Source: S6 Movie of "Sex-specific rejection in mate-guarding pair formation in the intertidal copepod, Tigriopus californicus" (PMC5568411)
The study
In this species an adult male can clasp another individual with his first antennae and swim with it before copulation. The authors put one male ("capturer") and one other animal ("target") together and film their behaviour, varying the target's sex, stage, mating status and whether it is alive.

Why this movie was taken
It is an example of a male with a living, previously mated adult female that has already released her egg sac. Both animals are unstained and intact; there is no fluorescent marker. They are seen from above in one well, in artificial seawater at about 23 °C (the tests used 48-well plates with 400 µl per well on an LED light pad). Recorded at 30 frames per second; this version plays at half speed. No clock or scale bar is visible in the frames supplied. Overlaid text fading in the first frame reads "Target (mated adult female)", with an arrow apparently pointing to the upper animal.

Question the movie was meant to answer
How do a male and an already mated female behave towards each other when placed together?

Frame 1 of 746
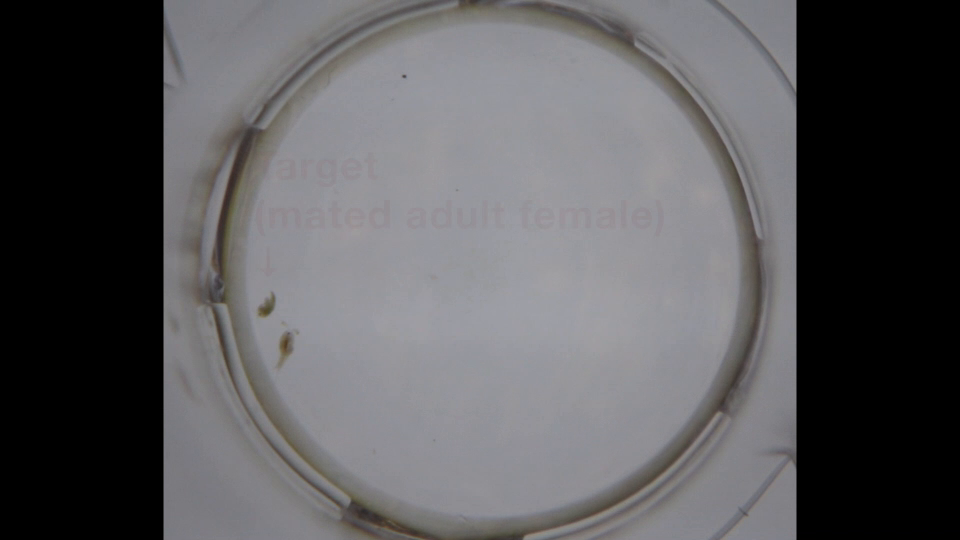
A male and a previously mated female *Tigriopus* share the well, free and not yet coupled. The label's arrow appears to mark the animal nearer it as the female. She is seen side-on with her body curved and carries no visible egg sac, as expected after its release. The male is presumably the other animal, seen from above, with the dark gut showing through his transparent cuticle, a tapering abdomen and two first antennae spread ahead of his head. In male *Tigriopus* these antennae are hinged, muscular claspers as well as sensory organs. They point broadly toward the female, about a body length away, so he is well placed to grasp her, though one frame cannot show whether he has detected her.

From other work, males typically clasp immature females and guard them until their final moult, and recognition depends largely on contact with surface chemicals. Females generally mate once and fertilize successive broods from stored sperm, so guarding a mated female should bring a male little paternity and cost her mobility. The test is therefore whether he still attempts capture, and whether any failure comes from his lack of interest, his release of her, or her active resistance. Both animals' closeness to the wall may simply reflect confinement.

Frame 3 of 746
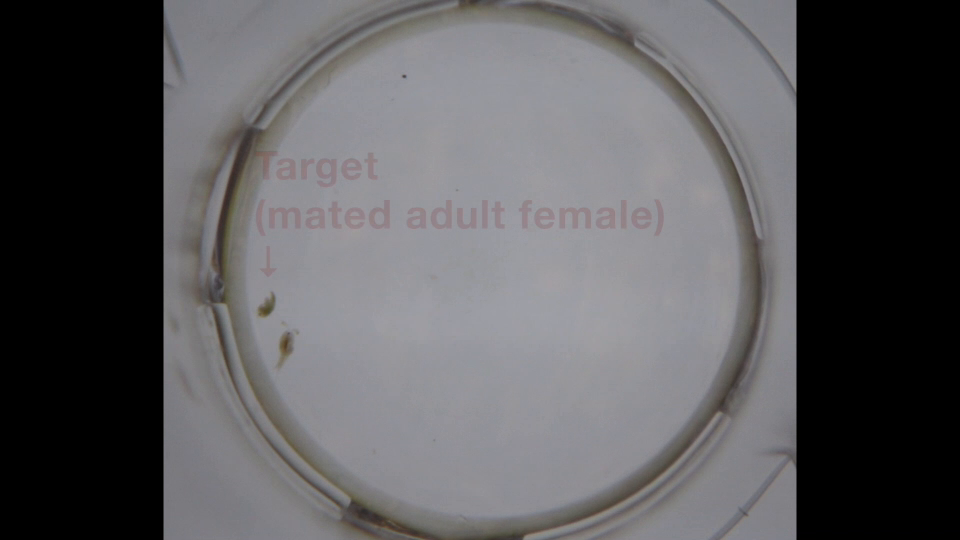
Neither copepod has visibly moved: the female keeps her curved, side-on posture and the male's body and spread first antennae hold the same pose, still about a body length from her and uncoupled. The label, now legible, more firmly identifies the animal under its arrow as the mated female, which supports the earlier reading that the other animal is the male.

This stillness says little about his interest or her receptivity. At half speed, two frames probably cover only a few hundredths of a second of real time, and the image may be held still while the label appears, so it cannot be read as a pause, a freeze response or a male ignoring her. If recognition does depend largely on contact, as other work suggests, he has not yet had the chance to assess her here, because no touch is visible.

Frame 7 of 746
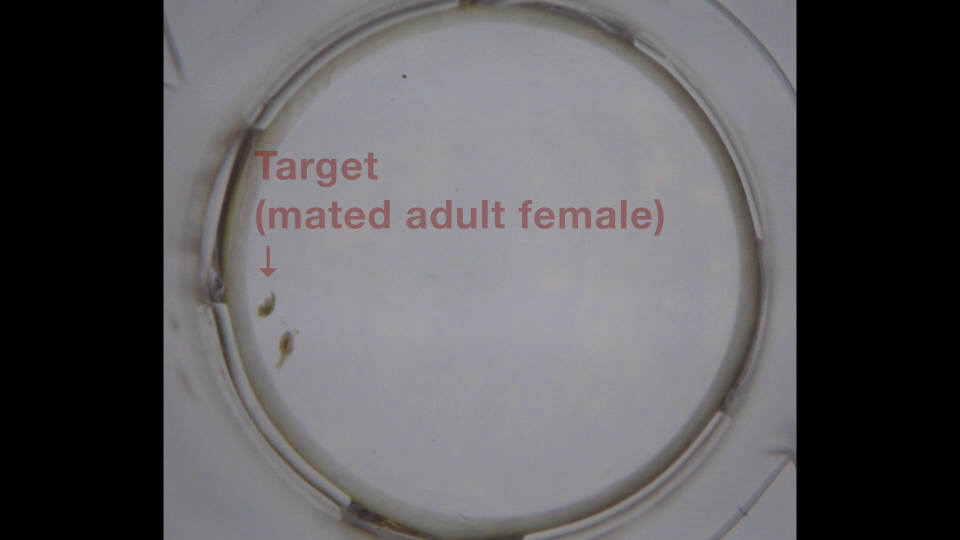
The pair remains uncoupled and neither copepod has visibly moved: the female keeps her curved, side-on posture and the male holds the same body axis and antennal spread. Even his fine antennae have not shifted while the label strengthened, so the image is more probably being held still for the annotation, and no behaviour should be read into this interval.

One refinement to the earlier spacing: the body length separates the two animals' centres, whereas the gap from his antennal tips to her body is less than half of that. A short lunge by him, or a small drift by her, could therefore bring his claspers into contact. He is close enough that he might sense her water movements or dissolved cues, but nothing here shows that he has, and neither pursuit nor avoidance has been seen.

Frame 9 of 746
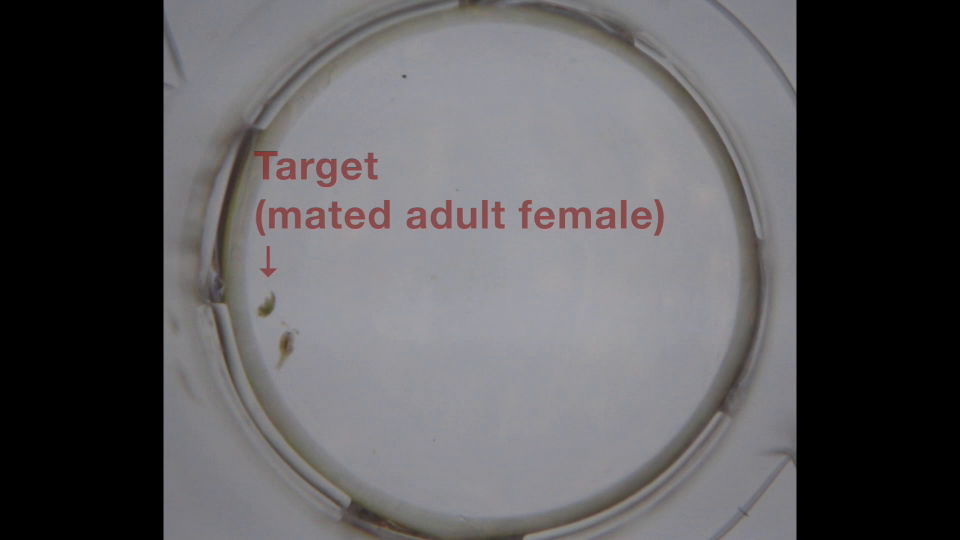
The male and the mated female remain separate and neither has visibly moved: her curved, side-on posture, his body axis and the spread of his first antennae all match the previous frame, with the same short gap between his antennal tips and her body. Only the label has strengthened, which fits the earlier reading that the image is being held still for annotation.

The interval therefore adds no evidence about his motivation or her receptivity. No contact, lunge or escape has been seen, so whether he will try to clasp her, and whether she would resist, remains open until the animals are seen moving.

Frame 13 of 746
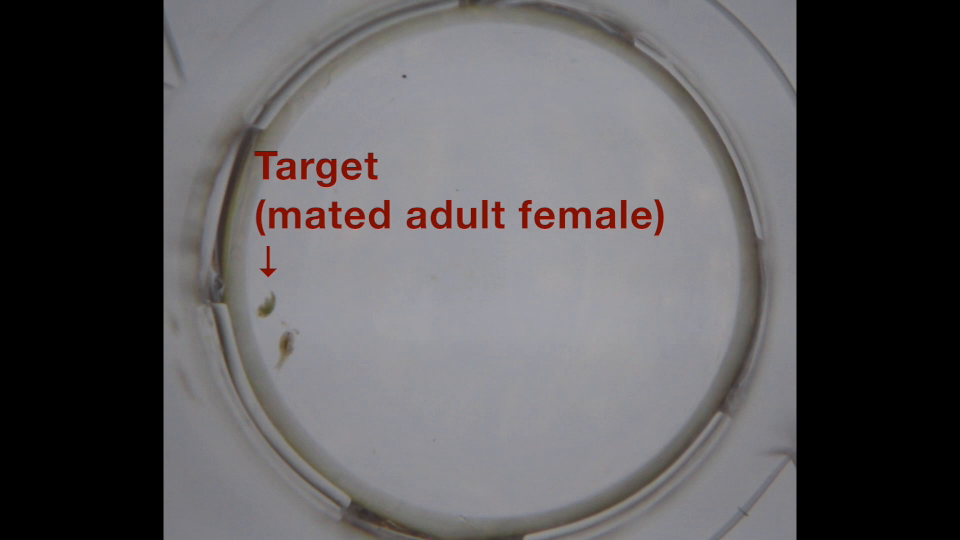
The male and the mated female are still apart and still motionless: her curved, side-on posture, his body axis and the spread of his first antennae are all unchanged, and the short gap between his antennal tips and her body has neither closed nor widened. The label has now reached full strength without either animal shifting, which further supports a still image held for annotation rather than two resting copepods.

The interval therefore says nothing about whether he has sensed her or whether she would resist. What it fixes is the starting condition: an uncoupled pair, with the male's claspers directed broadly toward a female he has not been seen to touch.

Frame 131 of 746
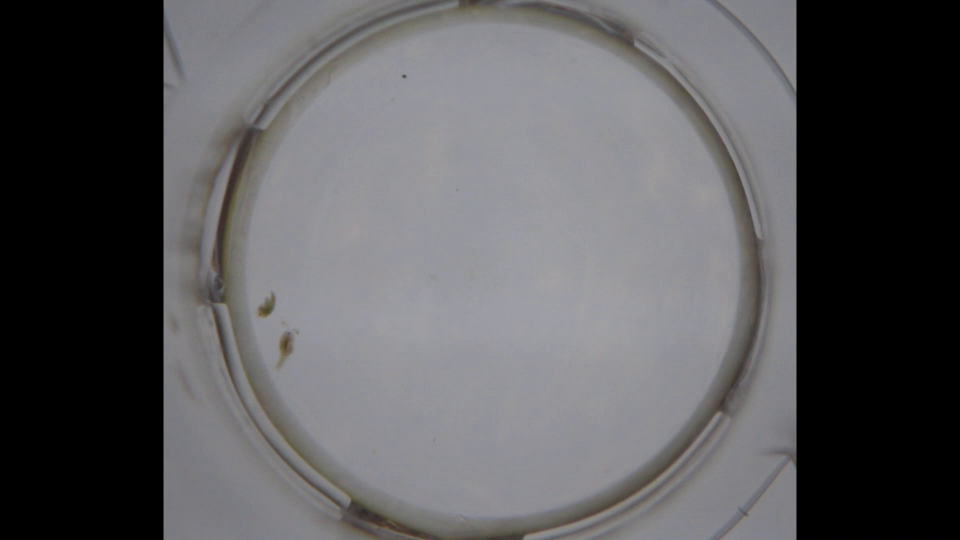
The second copepod is now confirmed as the adult male: a "Capturer (adult male)" label pointed to it before fading, so its sex no longer rests on inference from its spread antennae. The pair is still uncoupled, with the female in the same curved, side-on posture and the male's body axis, antennae and distance from her unchanged.

About 118 frames have passed, roughly two seconds of real time if the animals had been filmed live at half speed. Two living copepods would be unlikely to hold every visible appendage and their exact spacing that long, because swimming legs, antennae and small drifts would normally show. This strengthens the earlier reading of a still image held for annotation, so neither male disinterest nor female quiescence can be inferred. Both labels have now gone, and the behavioural test still starts from a male close to a mated female he has not been seen to touch.

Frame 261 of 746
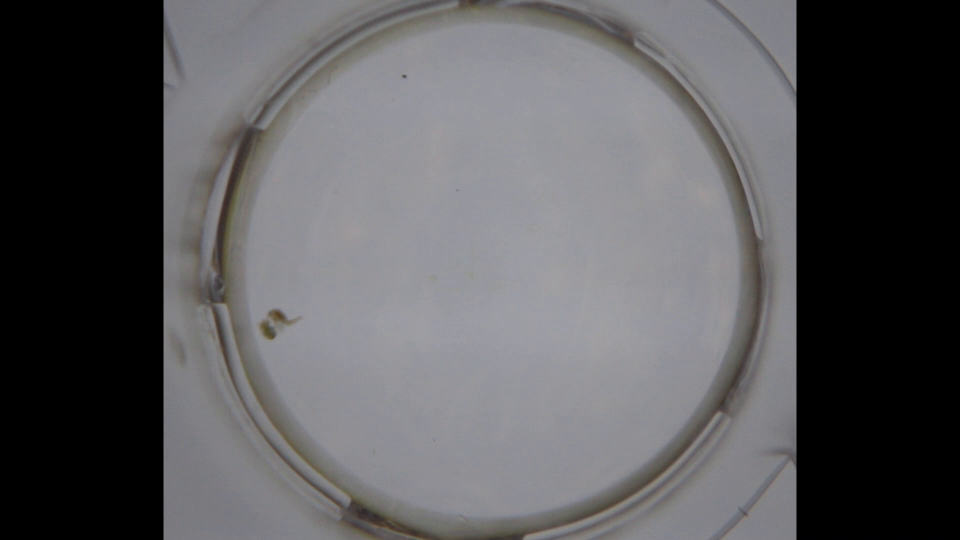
The male has captured the mated female: he sprang at her and caught her rear end with his front end, presumably with the clasping first antennae. Once the live recording began, both hardly moved for about a third of a second. She then pivoted, which swung her abdomen toward him, and he turned until one antenna reached the edge of her body. After a pause of about a tenth of a second he bent, lunged and was on her abdomen within another tenth. Her turn brought her rear into reach, but the capture was his action.

He then seems to work forward along her trunk, since his body overlaps hers more and more. By now the two lie folded together, the male arched with his abdomen trailing away from her and fine structures bridging the narrow gap; his claspers cannot be resolved. In the 1.4 s since the catch the pair has shifted only a small fraction of a body length, so she is not yet throwing him about and he is not carrying her. Her mated state did not prevent a capture attempt, which argues against simple male disinterest. Any sampling of her surface chemistry during the pause or the hold is only a guess.

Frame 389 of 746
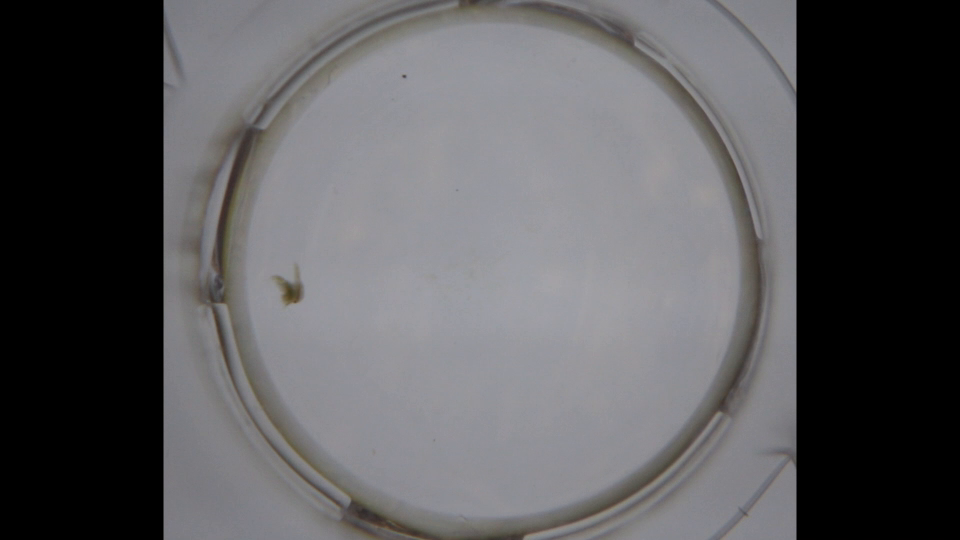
The female and male have gone from a quiet hold to a struggle. They stayed folded together for about another quarter of a second, then began whole-body bucking and spinning broken by brief rests, unlike the smooth swimming of a settled pair. Body tint, which differed between the labelled animals, still tells them apart. In one early burst the female's body is smeared by speed while the male's stays sharp, so she seems to drive that one; in others both move fast. In the latest fifth of a second the two pass from one curled mass to a splayed V, shifting away from the wall. Their front ends stay joined at its base and their abdomens point outward, hers on the side nearest the wall.

In the roughly two seconds since the last view the pair has followed a jerky path of six or seven body lengths yet ended less than one from where it was, so the effort gives no sustained travel. Water shows between the trunks at several moments, but the bodies never part by more than a small fraction of a body length, so he is holding on or regaining hold at once. Female resistance is the likeliest cause, since a mated female with stored sperm would gain little from being carried, although a male shifting his grip could add to the movement.

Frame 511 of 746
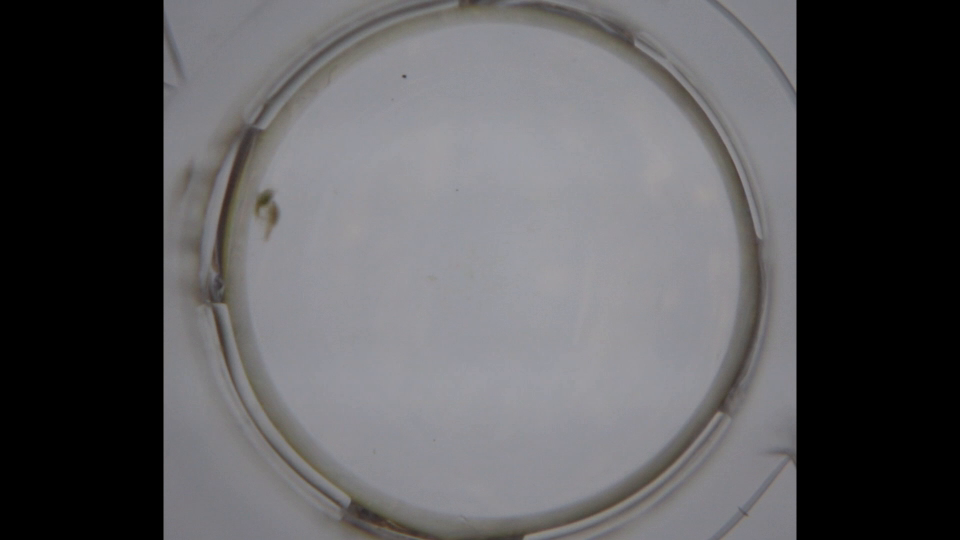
The female and male are still engaged about two seconds later, alternating struggle, short rests and brief travel. They curled into rings, spun, and once lay tightly curled against each other for about a fifth of a second before bending again. In one spin the female's body sweeps a blurred arc around a sharper male, which again points to her force. Most recently they darted about two body lengths along the wall in roughly 0.15 s, side by side with broad front ends leading, the female nearest the wall. Both trunks then curled until the abdomens nearly met, and the female turned across the male's front. Flexing trunk muscles probably drive the curls, and beating swimming legs, not resolved here, the dart.

A male carrying a passive mate should keep her in a stable position, so two independently bending bodies favour continued resistance or an unsettled grip, and both animals may be supplying force. A clear gap opens between the trunks during the dart, which his antennae could still bridge, or he may be losing and regaining contact. He has not abandoned her, which further weakens disinterest, but neither stable guarding nor a final escape is visible. Both animals can still be told apart by body tint.

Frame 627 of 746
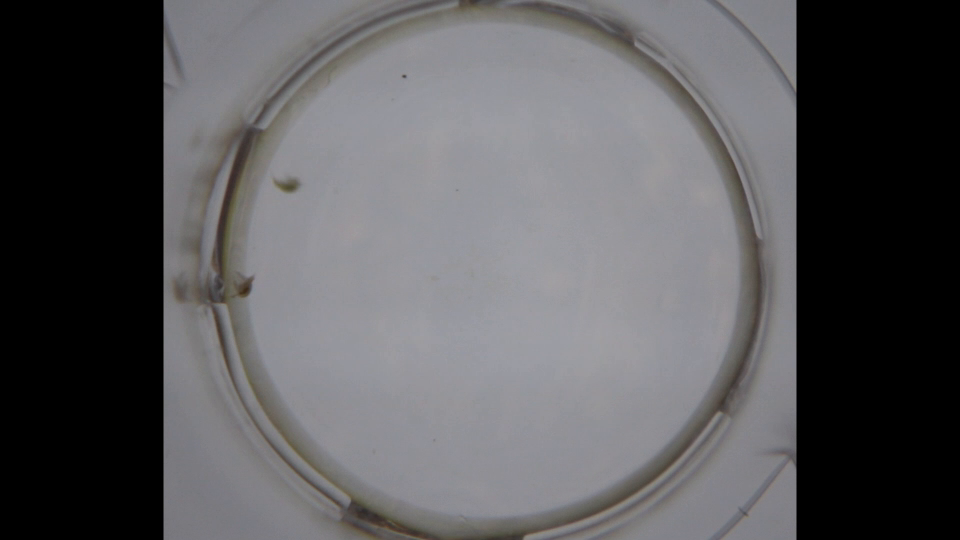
The encounter has not become mate guarding: the male came off the mated female about six seconds after he caught her. The pair first made its fastest run, along the wall and partly back, covering roughly six body lengths in under half a second. The female then stopped beside the wall, curled tightly, while the male shot from her side into open water, more than two body lengths in under a tenth of a second. He hung there with his antennae spread for about three quarters of a second. She stayed put for about a tenth of a second, then went to the wall and looped through open water in short bursts, once passing within about two body lengths of him, and he did not lunge. He has since moved to the wall, where he holds a bent posture. She has crept along the wall away from him and just burst back into open water, leaving them about three body lengths apart.

The long bout of bending beforehand makes female resistance the likeliest reason the grip failed. But at the separation it was he who left and she who stayed, so he may have been thrown off or may have let go and jumped clear. What undid his claspers is not resolved.

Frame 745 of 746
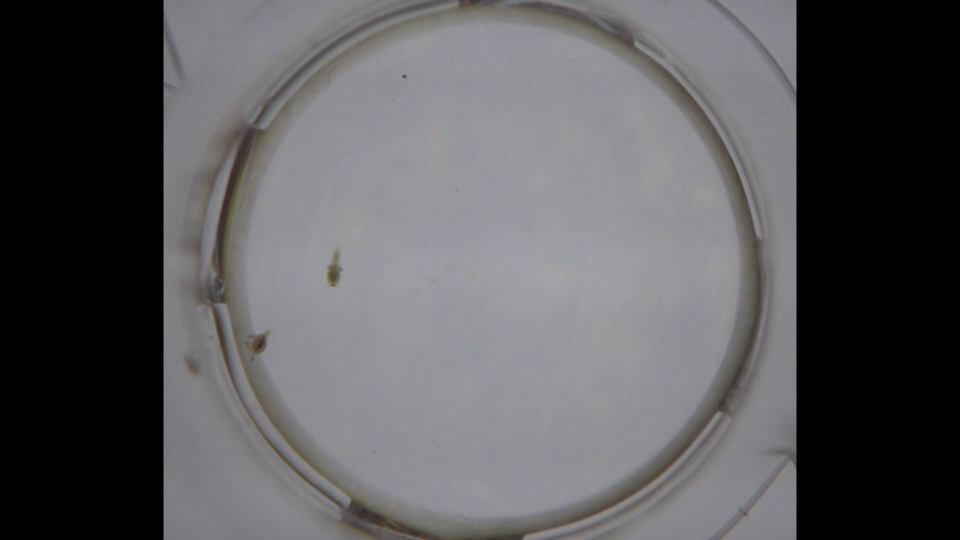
The encounter ends with the male and mated female uncoupled and neither renewing contact. Both can be followed continuously since they parted: the male is the animal at the wall and the female the one in open water. He kept still at the wall for about another three quarters of a second, then moved about one and a half body lengths along it and settled again, so his stillness was a pause, not exhaustion or injury. She crossed about two and a half body lengths of open water in short hops, rested for about a second, and made one more small hop. Over the last fifth of a second both are nearly still.

They never come closer than about two body lengths, so there was no brief contact in this interval, and they end about two and a half apart. Her hops bring her no farther from him, so she is not fleeing, and he neither turns on her nor lunges. He launched his capture from about one body length, so she may simply have stayed out of range, or the failed hold may have lowered his drive. The movie thus shows a captured mated female that did not become a guarded one. Her bending free remains the likeliest explanation, though release by the male cannot be excluded.

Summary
A male *Tigriopus* pairs by grasping with his hinged first antennae, and a swimming target can oppose him by flexing its trunk and beating its legs. Times are real seconds at half-speed playback. The image is held still until about frame 137, so only the last 10 s show live behaviour. The female pivoted, and at about 0.7 s (frame 177) the male lunged and caught her rear end. He held her almost in place, apparently working forward along her trunk, until about 2.3 s (frame 275). From then the pair bucked, spun, curled and darted with short rests (frames 389 and 511). After a fast run along the wall they parted at about 6.7 s (frame 539), six seconds after the catch: the male shot into open water while the female stayed curled at the wall. They were apart at frame 627 and still uncoupled at frame 745. Stable tandem swimming was not seen, and his claspers were never resolved.

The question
The movie answers it for one pair. The male started the capture, so her mated state did not stop him trying (frame 261). Vigorous bending followed, some of it clearly fastest in the female, which suggests resistance (frames 389 and 511). The hold then failed and was not renewed (frames 627 and 745). Frames 1 to 131 show only the starting arrangement. Female resistance is my preferred explanation, but the male was the one who left at the separation, so release by him after assessing her could look similar. In the paper's companion movie of an adult female not described as mated, the male stays attached behind the swimming female for about 12 s, to the end of the recording. That fits a difference in the target, but single examples cannot show how often mated females avoid guarding.

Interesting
1. The female hardly moved the pair for the first 1.6 s of the hold, and the struggle began only after the male seemed to have worked forward from her rear. Reaching her trunk may trigger resistance, or she may respond late. Confidence is high for the delay, low for the trigger. Side views at high speed, with the grip site scored against the first buck, would test it.

2. The paired animals alternate curling, opening, darting and resting. Repeated trunk flexion may load the male's antennal grip until it slips. Confidence is moderate for the movement, low for the mechanism. High-speed side views could show whose flexion precedes each slip, and anaesthetized mated females should be held longer if her movement matters.

3. After the separation the female once passed within about two body lengths of the male, who hung with antennae spread and did not lunge; he later settled at the wall. He may have lost motivation, be recovering, or lunge only at closer range. Confidence is high for who was where, low for the cause. Longer recordings, then offering him a virgin female, would distinguish these.

